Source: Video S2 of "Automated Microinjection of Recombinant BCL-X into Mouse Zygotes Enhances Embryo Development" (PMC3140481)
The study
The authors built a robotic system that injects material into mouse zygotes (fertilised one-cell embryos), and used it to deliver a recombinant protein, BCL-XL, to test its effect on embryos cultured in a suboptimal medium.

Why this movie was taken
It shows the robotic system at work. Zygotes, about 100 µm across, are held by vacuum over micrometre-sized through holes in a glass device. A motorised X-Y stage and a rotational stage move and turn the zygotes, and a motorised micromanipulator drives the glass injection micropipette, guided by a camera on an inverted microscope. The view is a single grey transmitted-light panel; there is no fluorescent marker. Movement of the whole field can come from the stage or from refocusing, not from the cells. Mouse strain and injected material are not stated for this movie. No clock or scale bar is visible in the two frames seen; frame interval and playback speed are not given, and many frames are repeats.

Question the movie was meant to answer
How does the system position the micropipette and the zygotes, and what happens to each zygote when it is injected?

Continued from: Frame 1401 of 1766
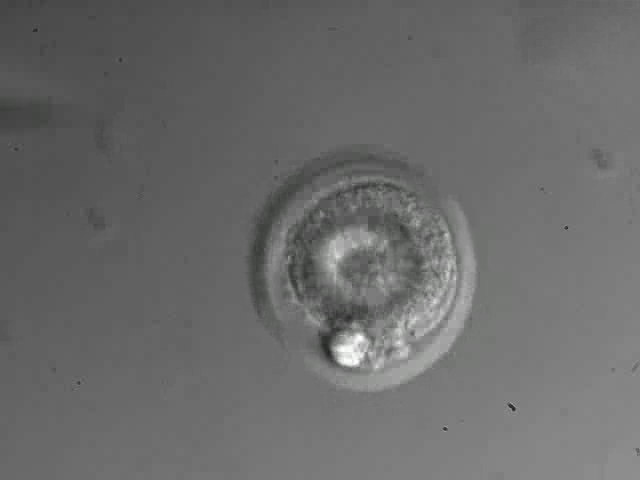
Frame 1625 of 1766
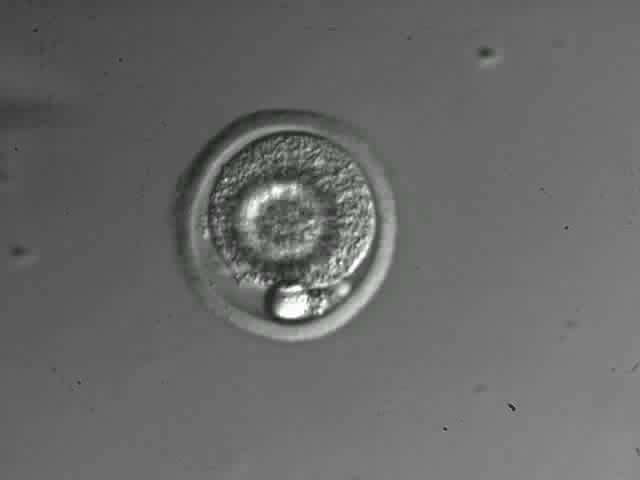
The zygote has finished most or all of its planned rotation and kept its internal arrangement. Its polar body, granular fragments and smaller bead turned together by roughly 15 degrees more, about the same angle as the particles on the nearby surface. The rotational stage therefore carried the cell inside its zona pellucida with no obvious lag, consistent with suction holding it. The turn was gradual and then stopped; the zygote next shifted toward the needle side and partly back without turning, so the stage was repositioning it. The polar body now lies roughly at a right angle to the needle's axis, clear of a central approach.

With sharper focus, the closed zona, dense granules and smooth oolemma, flattened under the polar body, confirm that the earlier gaps were optical. The central ring is concentric with the cell and its interior looks as granular as the cytoplasm, with no nucleolus visible. It is therefore probably the suction hole or lensing rather than a pronucleus. The needle has not touched this cell.

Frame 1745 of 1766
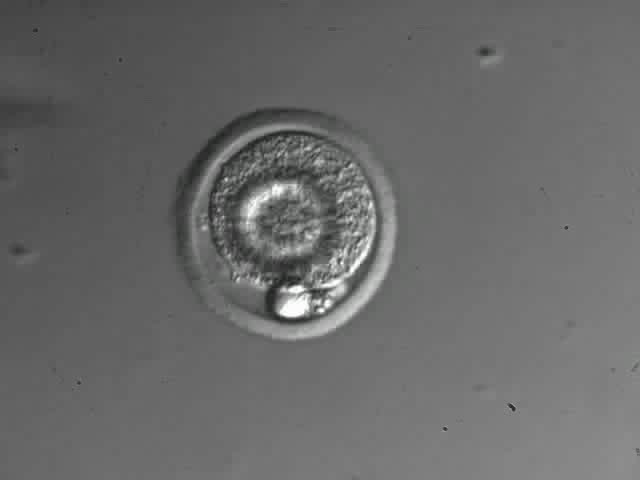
The rotated zygote has now taken the needle with its polar body kept out of the path, and has come through intact. As the needle drove in, the whole zygote slid about a quarter of its width away at first, then about a tenth while the needle was held, while surface debris stayed put, so the push moved it over its holder. Fine streaks deep in the cytoplasm mark the needle's line, and the oolemma near the polar body was pulled straighter. The zygote then returned as the needle backed off, probably through suction plus drag from the needle.

The polar body returned to its bearing at a right angle to the needle, so the turn held under load. In oocyte injection generally the polar body is set this way to keep the nearby spindle out of the needle's path (PMC12401136). The small bead beside it became less distinct, perhaps from slight shifting of fragments or focus.

The central ring stayed nearly fixed while the cell slid over it, so it is almost certainly the suction hole, not a pronucleus or the cell's lensing alone. Cell size, granules and perivitelline gap are unchanged, with no leak. Elastic recovery therefore looks complete, but puncture, delivery and later survival are unproven.

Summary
The mouse zygote acts as a soft, elastic cell inside a tougher zona pellucida. Suction is reported to hold the zona, while the stage carries the cell and the needle indents it. No clock is shown, so times are frame numbers.

At frame 1 only the needle and probable device features were visible. Six zygotes were then injected in turn. The stage brought five of them in, by about frames 61, 237, 417, 701 and 873; the fourth appears across a film cut at about 580–605, already meeting the needle. Each slid along the needle's axis, by about a sixth to a third of its width at most, partly recoiled while the needle was held, and returned to its place with a nearly round outline.

After a cut, another zygote was turned by about 40 degrees between about frames 1181 and 1555, its polar body, fragments and cell moving together. It then took the needle and recovered by frame 1745. No zygote lysed, visibly swelled or lost cytoplasm while in view. In other cells, calcium-triggered repair reseals wounds; here, simple elastic recoil remains possible.

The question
The movie answers positioning clearly but injection outcome only partly. The stage swaps zygotes (frames 225–241, 405–421, 689–701 and 861–873), and the needle withdraws, often out of focus, between entries. Rotation moves the polar body to roughly a right angle to the needle's axis (1181–1555), probably to protect nearby chromosomes, although no pronuclei are identified. The stage carried cells without visible rolling, consistent with suction. Under the needle, however, they slid, and the fourth probably also tipped and righted itself (604–610).

Needle entry caused reversible deformation, seen within 61–221, 241–397, 421–645, 701–857, 873–1005 and 1625–1745. In the third the tip probably reached the far oolemma (484–496). Membrane puncture, protein delivery, resealing and later development are not shown; each zygote is followed only briefly.

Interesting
1. The cell and its polar body turned with the zona and the surface particles, about 40 degrees, without obvious lag (1181–1555). The tight perivitelline space or membrane contacts may couple them. I am confident of the shared rotation but not its cause, nor whether pronuclei followed. Labelling zona, cortex and chromatin while varying rotation speed would test this.

2. Polar-body material differed between zygotes: a lobe with a granular cluster (241), a small cluster (873), a large body with fragments (1745). This may reflect first-polar-body degeneration, which in mice comes soon after extrusion (PMC9337984), or different times after fertilisation. I am confident of the difference, less of its meaning; focal plane contributes. DNA and membrane staining with focal stacks would separate these.

3. In the fifth zygote a refractile lobe grew at the deep end of the needle's path while the needle was held (766–775) and vanished on withdrawal. It could be a droplet of injected fluid or a pocket of oolemma folded around the tip, a known cause of failed delivery (PMC6526459). I am confident that it grew, not of what it was. A membrane label and a dye in the needle would show whether the fluid stayed in the cytoplasm.

